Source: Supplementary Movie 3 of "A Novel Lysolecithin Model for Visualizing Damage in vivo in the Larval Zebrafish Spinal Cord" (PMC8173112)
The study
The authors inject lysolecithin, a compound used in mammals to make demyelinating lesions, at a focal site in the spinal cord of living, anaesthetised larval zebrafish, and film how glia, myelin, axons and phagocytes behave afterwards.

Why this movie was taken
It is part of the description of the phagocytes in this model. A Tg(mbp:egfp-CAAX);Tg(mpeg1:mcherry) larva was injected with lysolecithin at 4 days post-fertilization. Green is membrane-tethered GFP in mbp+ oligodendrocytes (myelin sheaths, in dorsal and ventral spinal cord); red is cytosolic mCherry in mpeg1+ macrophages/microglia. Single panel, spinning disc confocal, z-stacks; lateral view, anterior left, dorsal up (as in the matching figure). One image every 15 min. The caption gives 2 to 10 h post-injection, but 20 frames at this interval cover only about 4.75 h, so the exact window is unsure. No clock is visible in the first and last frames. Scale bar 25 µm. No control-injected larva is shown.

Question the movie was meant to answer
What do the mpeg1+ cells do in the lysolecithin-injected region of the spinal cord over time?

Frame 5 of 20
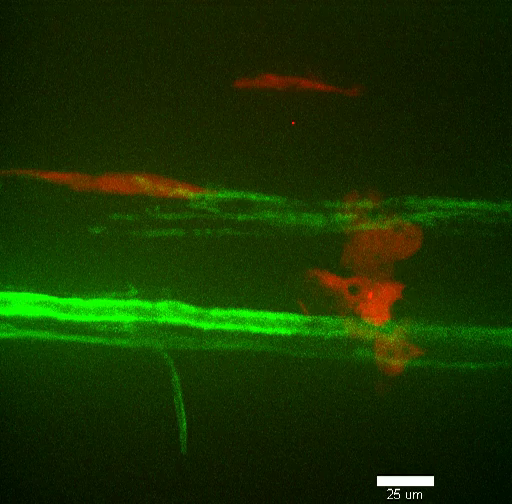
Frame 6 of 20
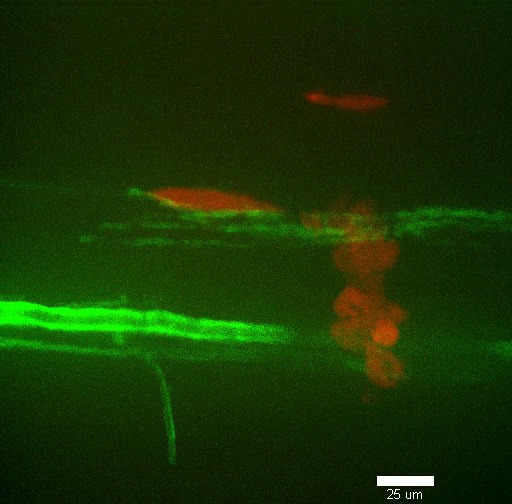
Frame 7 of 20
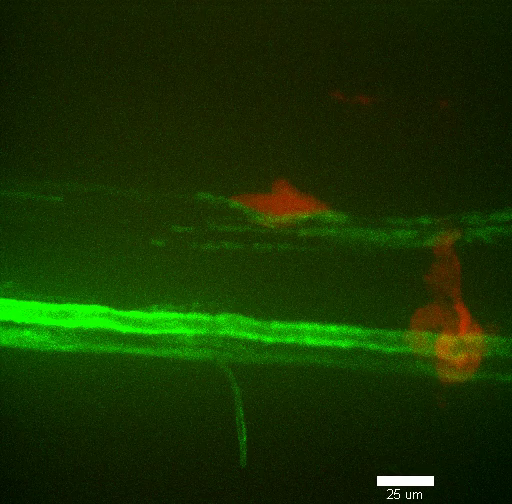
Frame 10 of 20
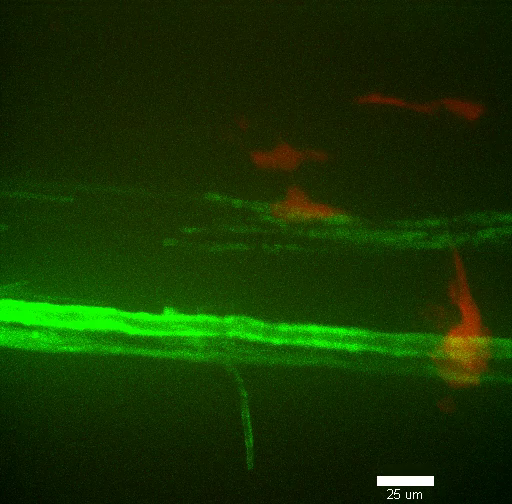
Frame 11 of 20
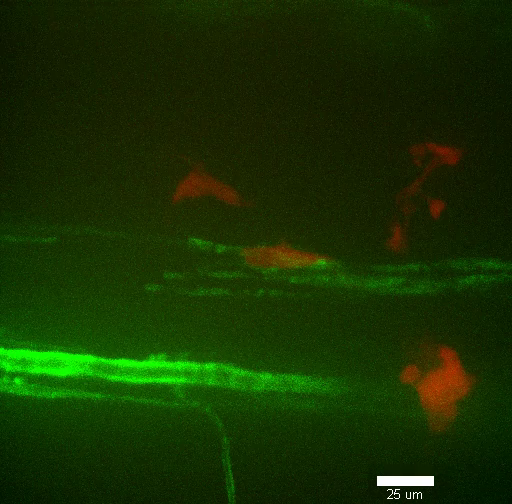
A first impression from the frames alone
Dividing phagocyte lifts off the tract and splits across its former long axis. Seen: a cell elongated along the cord (frames 5-7) rounds by frame 8 with its centre roughly 10 µm more dorsal, above the sheaths. By frame 9 it is two touching spheres stacked almost dorsoventrally, and by frame 10 the daughters are one dorsal to the cord and one on the myelin. Known: many cells divide along their interphase long axis, which here would have placed both daughters along the tract. Inference: the cell detaches from the axon bundle to round up, and the orientation of division seeds one daughter outside and one at or inside the cord, so a single division could supply two compartments. Chromatin is unlabelled, and this is one event.

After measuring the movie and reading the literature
Phagocyte rounds up and divides across the tract
In an injured fish spinal cord, one phagocyte lying along the myelin pulled in its ends, rounded up on top of the tract and split at about a right angle to its earlier length, leaving one daughter on the myelin and one above it; the paper's own figure already shows this division, and a single event cannot show that its direction matters.

What is missing comes first. This is one division in one larva, with no chromatin label, no depth, no cord-boundary marker and no control. Whether the axis is non-random cannot be tested at n = 1.

The event itself is real. One mpeg1+ phagocyte lies along the dorsal myelin (58 µm long in frame 6), shortens with a dorsal bulge in frame 7, becomes a 24 x 20 µm ovoid in frame 8 and two near-equal spheres in frame 9. Red signal is steady across the split (164k, 171k, 160k in frames 8-10). I call it a division at about 95%. Against strict conservation, signal fell 29% from frame 6 to 8 and the upper daughter is dimmer in frame 10. A touching pair in Movie 4 is two cells that met, so touching spheres alone would not have been enough.

The first reader's geometry holds. The centre rises 8-11 µm, and the frame 9 axis is 16° from vertical, about 83° to the tract.

The reading needs trimming. The cell's lower edge stays about 1 µm from the sheath in projection, so a clear detachment is not shown; a flat cell that balls up on its support gains height anyway. The axis ignores the interphase length but matches the shape in frames 7-8, as known in cultured cells (PMC12193269), unless frame 8 is already anaphase or the pair turned later.

The two-compartment idea is weak. The daughters do diverge: the upper is mostly 13-26 µm above the sheath line, the lower 22 µm below by frames 13-14. But the upper is at tract level in frame 12, another phagocyte is over 50 µm dorsal before this division, and the paper's own dashed cord mark reaches roughly to the upper daughter. Phagocytes in this model cross myelin layers anyway (Fig. 5A).

The source paper uses this exact event as Fig. 6A, to show proliferation; its Results and phagocyte Discussion say nothing on axis or daughter position. Nearest known: 35% of first satellite-cell divisions are perpendicular to the myofibre (PMC3157006); poorly attached cells divide out of plane (PMC7614879). What is left as new is the cell type and place. I saw no second division in the sampled frames of Movie 2 or in Movie 4, where lesion frames 1-32 were viewed in full. It is a tidy single instance of known behaviour.

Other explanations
1. Two separate cells meeting (about 3%). For: Movie 4 frame 28 (1 pair) shows this can look the same. Against: one cell in frames 6-8, signal does not rise in frame 9, each half about equal.
2. Death or fragmentation (about 1%). Against: both products spread and move.
3. Chance spindle angle, or turning of the pair after cleavage (about 45% as the cause of the angle). For: n = 1, 15 min steps; nothing excludes it.
4. Projection (about 25% that the 3D angle or compartment differs materially). For: flattened z-stack. Against: the spheres barely overlap at 12-13 µm apart.
5. Division seeds one daughter outside and one in the cord (about 10%). For: upper is 23-26 µm above the sheath in frames 10-11 and mostly dorsal afterwards; lower goes ventral of the sheath line by frames 12-14. Against: no cord border is labelled; the dashed cord mark in Fig. 6A reaches roughly as high as the upper daughter (by eye, approximate); the upper is at tract level in frame 12 (-0.7 µm); another phagocyte sits 53-57 µm above the sheath line in frames 5-6, before the division; and in Movie 4 an elongated cell on the dorsal tract (frames 13-16) is followed by one near the ventral tract (frames 17-18) with no division seen (identity inferred).

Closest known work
Nearest opened: PMC3157006 (passages): muscle satellite cells on myofibres in vitro, 244 tracked; 65% of first divisions parallel and 35% perpendicular ('vertical') to the fibre. Same: a cell on an elongated support dividing off its surface. Differs: muscle, in vitro. Left as new: only the cell type and place (phagocyte on myelinated tract, in vivo), n = 1.
PMC8173112 (source, passages and Figs 5-6 opened): same event; orientation and daughter position not discussed.
PMC12193269 (passages): prometaphase axis predicts spindle better than interphase axis; HeLa and NIH3T3.
PMC7614879 (passages): lost substrate attachment (Ras, very soft gels) gives out-of-plane divisions; cultured cells.
PMC4696517 (passages): mitotic MDCK cells rise out of narrow pillars, divide, daughters return.
PMC8341987 (passages): 22 mouse microglial divisions, 91% with soma enlargement and elongation first; here the cell rounds fully.
PMC4872764 (abstract only): elongated mitotic cells in 3D collagen divide along the long axis; the opposite result, in cells that stay elongated.
PMC7423972 (abstract only): review of mitotic rounding.
No paper found on phagocyte division axis relative to an axon tract (a limited title/abstract search).

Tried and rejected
Two-cell encounter (single precursor, steady signal). Frame-shift artefact (rise and axis survive alignment). Threshold dependence (12 settings). More divisions in Movies 2 and 4: none accepted. Automatic scan of Movie 4: uninformative. Watershed spacing of 9.7 µm replaced by a two-component fit (12.3-13.3 µm). The dashed line as an exact cord border: too coarse. Searches for macrophage/microglia division orientation: no direct precedent. Tests that could not be run: chromatin, z position, cord border, control larvae, random-axis test (n = 1).

